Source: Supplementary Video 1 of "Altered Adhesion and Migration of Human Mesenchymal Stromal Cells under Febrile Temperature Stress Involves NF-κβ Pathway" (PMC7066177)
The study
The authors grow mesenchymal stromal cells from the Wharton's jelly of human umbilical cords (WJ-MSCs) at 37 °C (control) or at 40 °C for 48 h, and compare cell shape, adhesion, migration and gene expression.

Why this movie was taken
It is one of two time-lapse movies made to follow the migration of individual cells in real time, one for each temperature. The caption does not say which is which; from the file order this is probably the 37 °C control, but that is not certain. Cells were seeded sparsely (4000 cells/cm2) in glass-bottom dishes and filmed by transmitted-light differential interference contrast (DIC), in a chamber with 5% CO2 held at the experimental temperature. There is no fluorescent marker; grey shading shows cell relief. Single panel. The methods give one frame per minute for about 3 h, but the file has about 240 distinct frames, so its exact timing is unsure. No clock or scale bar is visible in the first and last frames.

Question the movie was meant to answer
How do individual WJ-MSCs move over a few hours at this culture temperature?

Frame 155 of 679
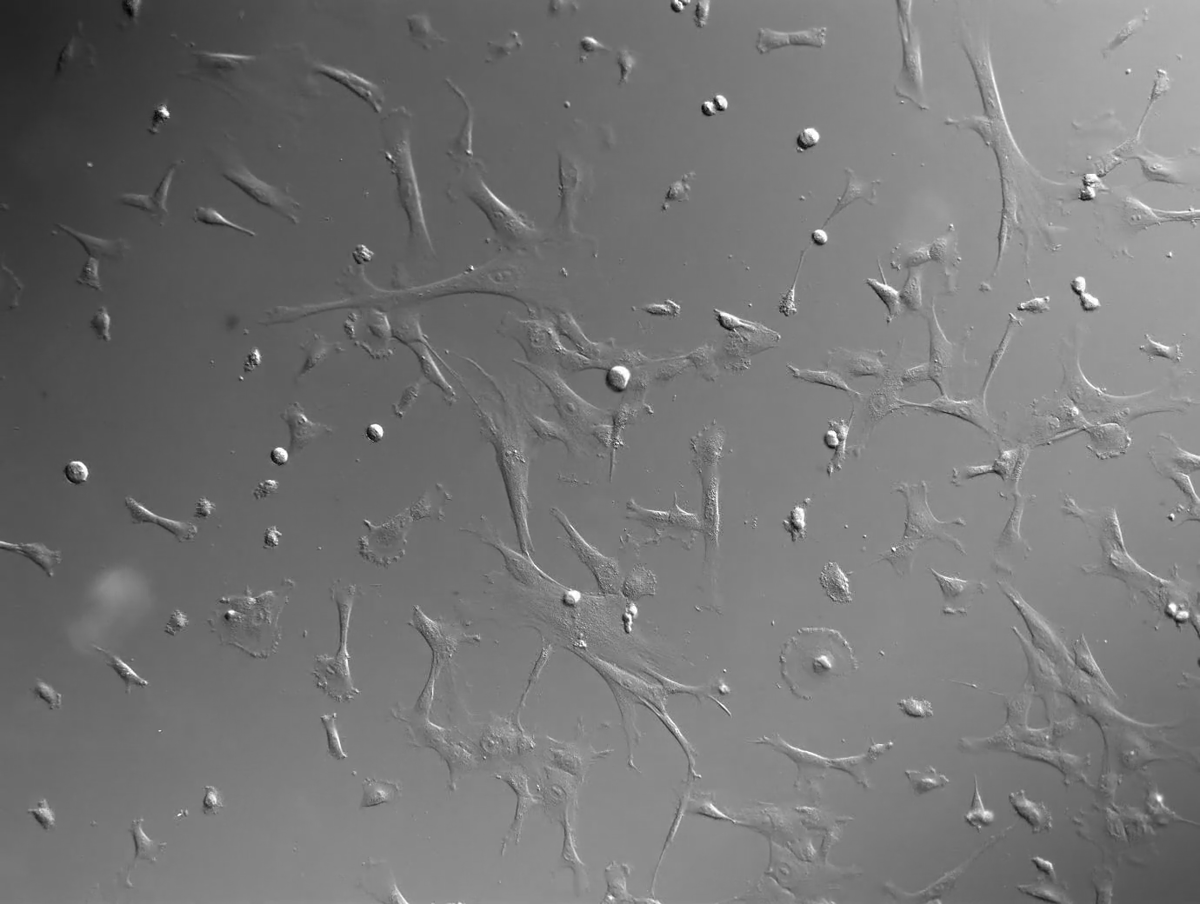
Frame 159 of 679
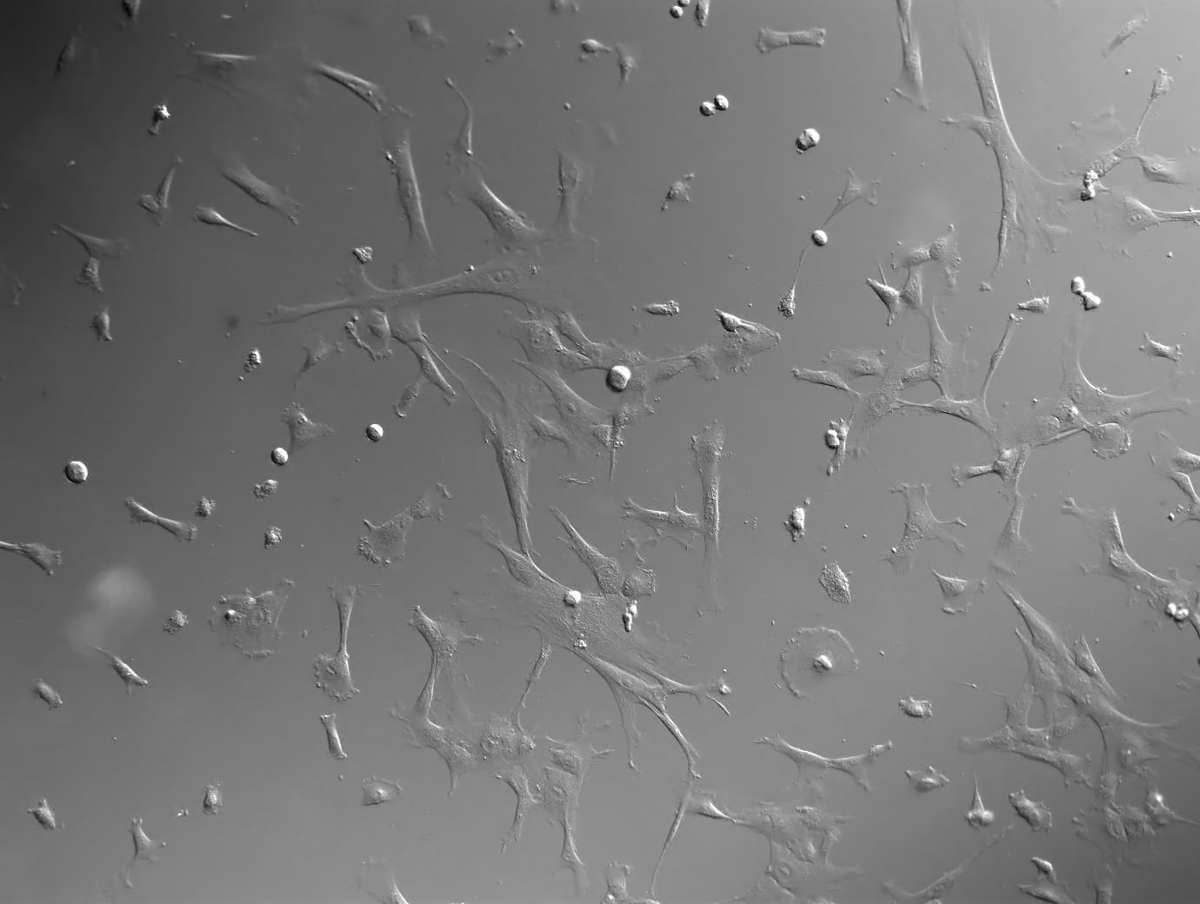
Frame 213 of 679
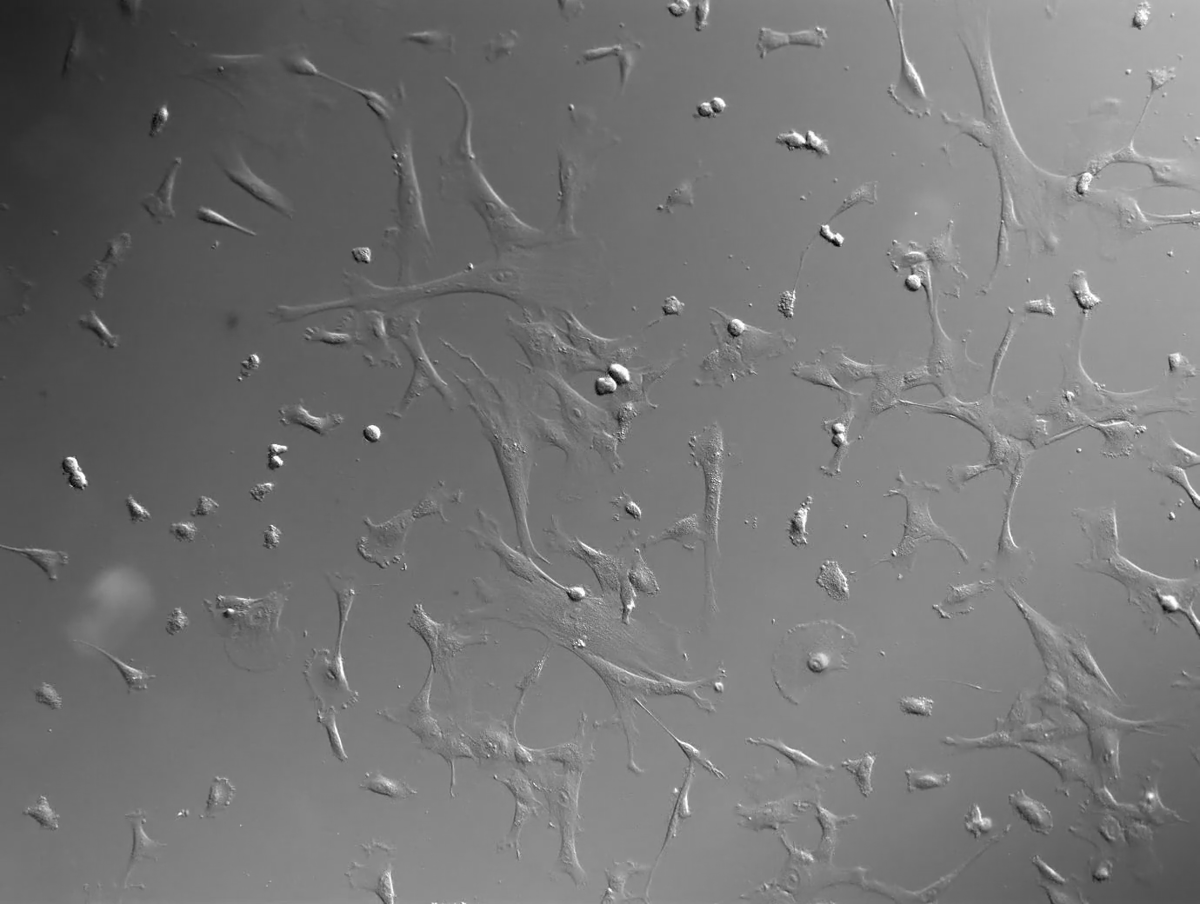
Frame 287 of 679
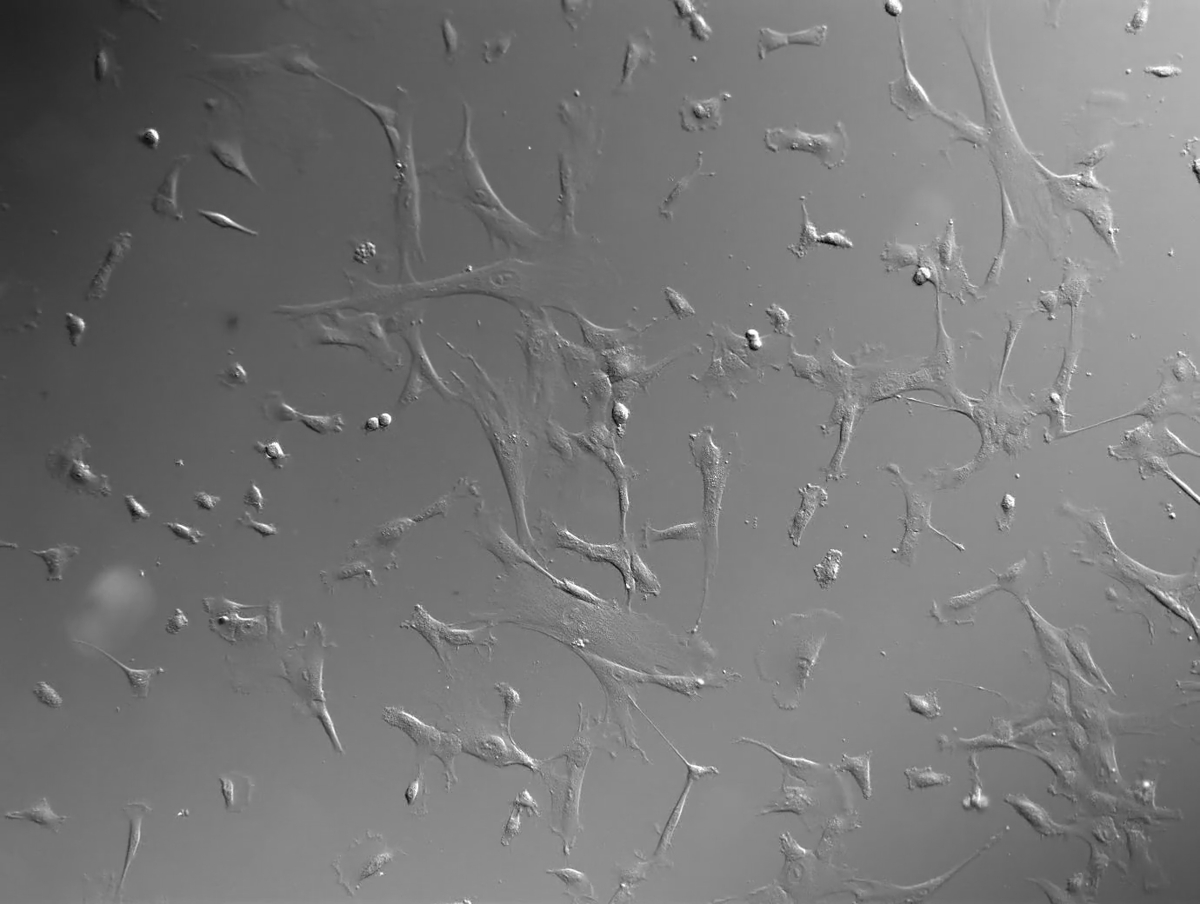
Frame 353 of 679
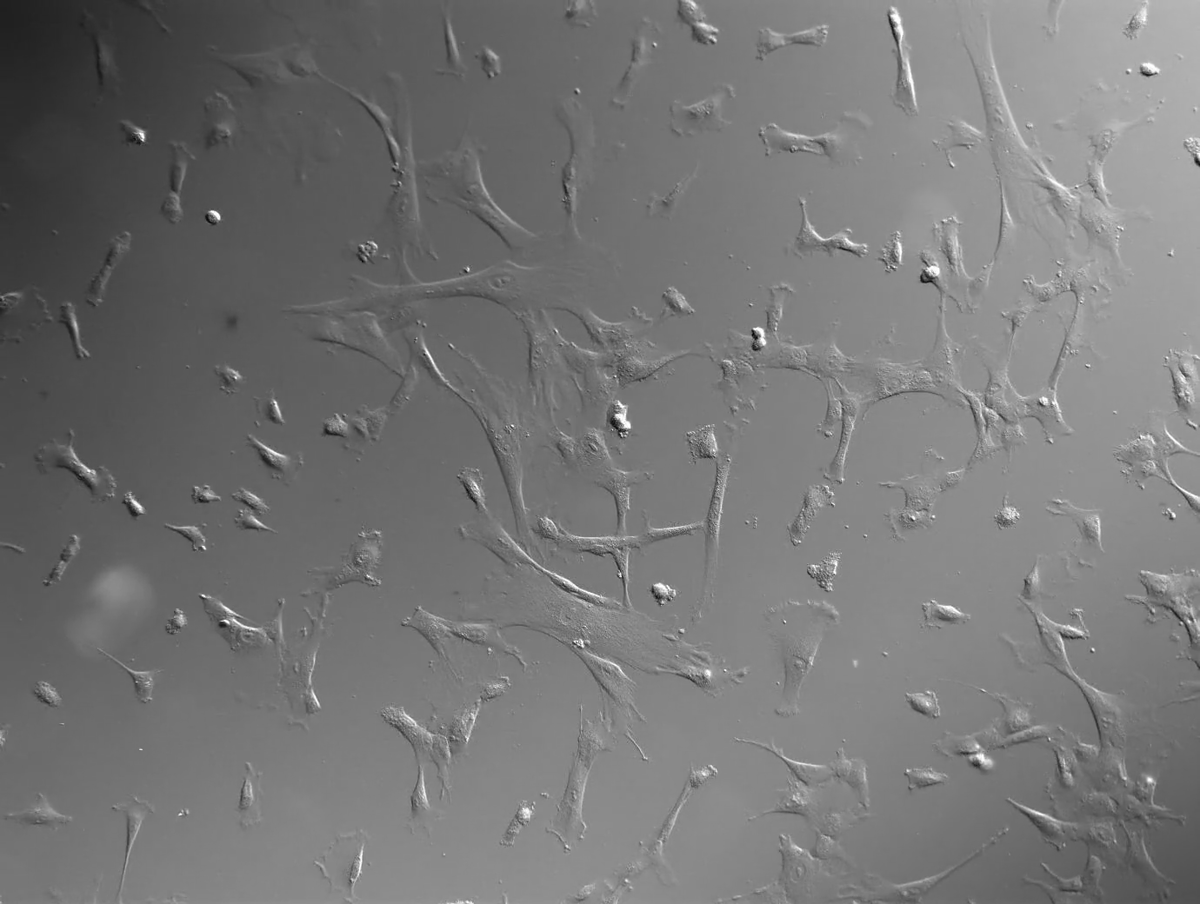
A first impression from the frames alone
A cell divides while tethered at both ends, and the small body on its lower thread persists as a separate, shape-changing unit. Seen: between about 97 and 117 the cell body rounds. A spread fan stays on one side, and a long thin strand leads to a flat foot on the other. The ball cleaves around 175-194 with both links in place. The upper fan is drawn in with one daughter near 252. The lower body is still on its thread at 272. By 287-310 the thread is gone, and a small body near the same place has respread and then appears as a spindle. Established: mitotic cells often keep retraction fibres, and some elongated cells do not round completely. Inference: either the lower body was a neighbouring cell from the start, or mitosis stranded a piece of peripheral cytoplasm that stayed adherent and motile (a cytoplast). The second would mean division distributes cytoplasm among more than two units. DIC at this scale does not show whether the body has a nucleus, and its identity across 272-291 is my inference.

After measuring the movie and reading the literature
A dividing stem cell keeps its spread foot
In one filmed division, a human umbilical-cord stromal cell rounded up and split while a broad flat foot stayed spread on the dish beside it, and the small body hanging from its other end was already a distinct unit before division began.

Two tests needed to settle this, a nuclear and a membrane marker, cannot be run on this movie. What follows rests on one division.

The first reader saw a cell divide while held at both ends and asked whether the small body on its lower thread was cytoplasm left behind by division. The division is real; that reading is not supported.

Full-resolution frames show a ball by frame 105 and two daughters by 189, with a flat fan above and a thread below. The field does not drift. Repeated frames are padding, about 190 distinct frames, close to one per minute for 3 h.

The lower body is present at frame 1: a granular, ruffling unit notched off from the mother, whose nucleus is visible. It extends away from her before she compacts, and by frames 39-57 only scraps bridge them. It was therefore not made by mitosis, although a membrane bridge cannot be excluded. After the thread disappears between 273 and 277 the same body can be followed by eye into the later spindle. No clear nucleus was found. I infer a small neighbouring cell rather than a shed fragment, at about 60%.

The better observation is the upper fan. It grows from the mother's own process, covers about 820-1210 pixels beside a ball of 323-389, and collapses towards one daughter between frames 235 and 243. Three isolated dividing cells had no such material (0, 8 and 0 pixels against 729), and three more touch neighbours and cannot be scored, so the fan is 1 of 4 scorable divisions. The ball is 26 um wide against 30-34 um for those three; cytoplasm left outside or a small mother would both do this. The cleavage axis lies 64 degrees from the fan-to-thread line at frame 169, growing to about 80 by 201, so some of it is later rotation; earlier values, 43-59 degrees, come from a nearly round ball. The other movie showed no clear cleavage in sampled frames.

Shape retention in dividing motile mesenchymal-like cells is published (PMC7619237), and so are mitotic retraction fibres (PMC7614879). What is left is one example of rounding combined with a retained process. Why it was kept and whether daughters differ are untested. The source paper uses the movie for migration; Fig 2a shows this field as the control and marks other cells. Figs 1, 3, 4 and 7 do not show this recording.

A side lead, unproven: in the 40 C movie two spread cells come apart without rounding, either interphase fragmentation or late sister separation.

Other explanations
1. Mitosis strands a cytoplast below (first reader's second option): about 4%. For: no clear nucleus, thread to the mother. Against: the body is distinct and ruffling well before compaction.
2. The lower body is anucleate, torn off in interphase before or around frame 1: about 30%. For: small, granular, no clear nucleus; in Supplementary Video 2 two spread, unrounded cells come apart in two (between frames 423-427 and 475-481), in the second with one nucleus seen beforehand. Against: those could be late sister separation or touching cells, and no tearing of this body was filmed; it persists to about 679 and spreads.
3. Recent sister of the mother on a midbody bridge: under 5%. Against: she enters mitosis within about 25 min of frame 1.
4. Upper fan is a third cell: about 10%. For: it forms its own granular lump at 243-263 before joining the upper-left daughter. Against: it grows from the mother's process (frames 1-91) and no nucleus is seen in it.
5. Drift, splice or wrong identity: under 5%.

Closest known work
Nearest: PMC7619237 (opened in passages): elongated motile mesenchymal-like cells keep interphase shape in mitosis, the most protrusive keep extending, and daughters differ in size. Same: a long process stays spread through division and ends in one daughter. Left as new: one untreated WJ-MSC on glass whose body becomes a ball while only the process persists; daughter size asymmetry was not measured here.
PMC7614879 (opened in passages): retraction fibres hold mitotic cells, orient division and guide respreading. Same: thin links persist. Different: a broad fan, and a cleavage axis about 64-83 degrees off the fan-to-thread line.
PMC4872764 (abstract only): cells in 3D collagen divide elongated along the long axis; 2D cells typically round. Different: 2D, one process, off-axis.
PMC12341899, PMC13419584 (abstracts only): enucleated cells or cytoplasts can move. Ten searches gave no report of cytoplasts left by mitosis in WJ-MSCs; that is not proof of absence.

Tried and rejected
Automatic tracking of the lower body failed twice: it jumped to debris or merged with the mother, then leaked into the thread at 93-205 and merged with neighbours after 257. Nucleus search gave no decision. My earlier '1 of about 7' was replaced by 1 of 4, because three comparison cells touch neighbours; F scored 656 px, close to the 729 px of this cell, but by eye that material may be an adjoining cell, so a fan there is not excluded. My by-eye division angle was replaced by a measured one, which grows with time. The count of round bright objects was not used as a mitosis count, since debris and dead cells are included.

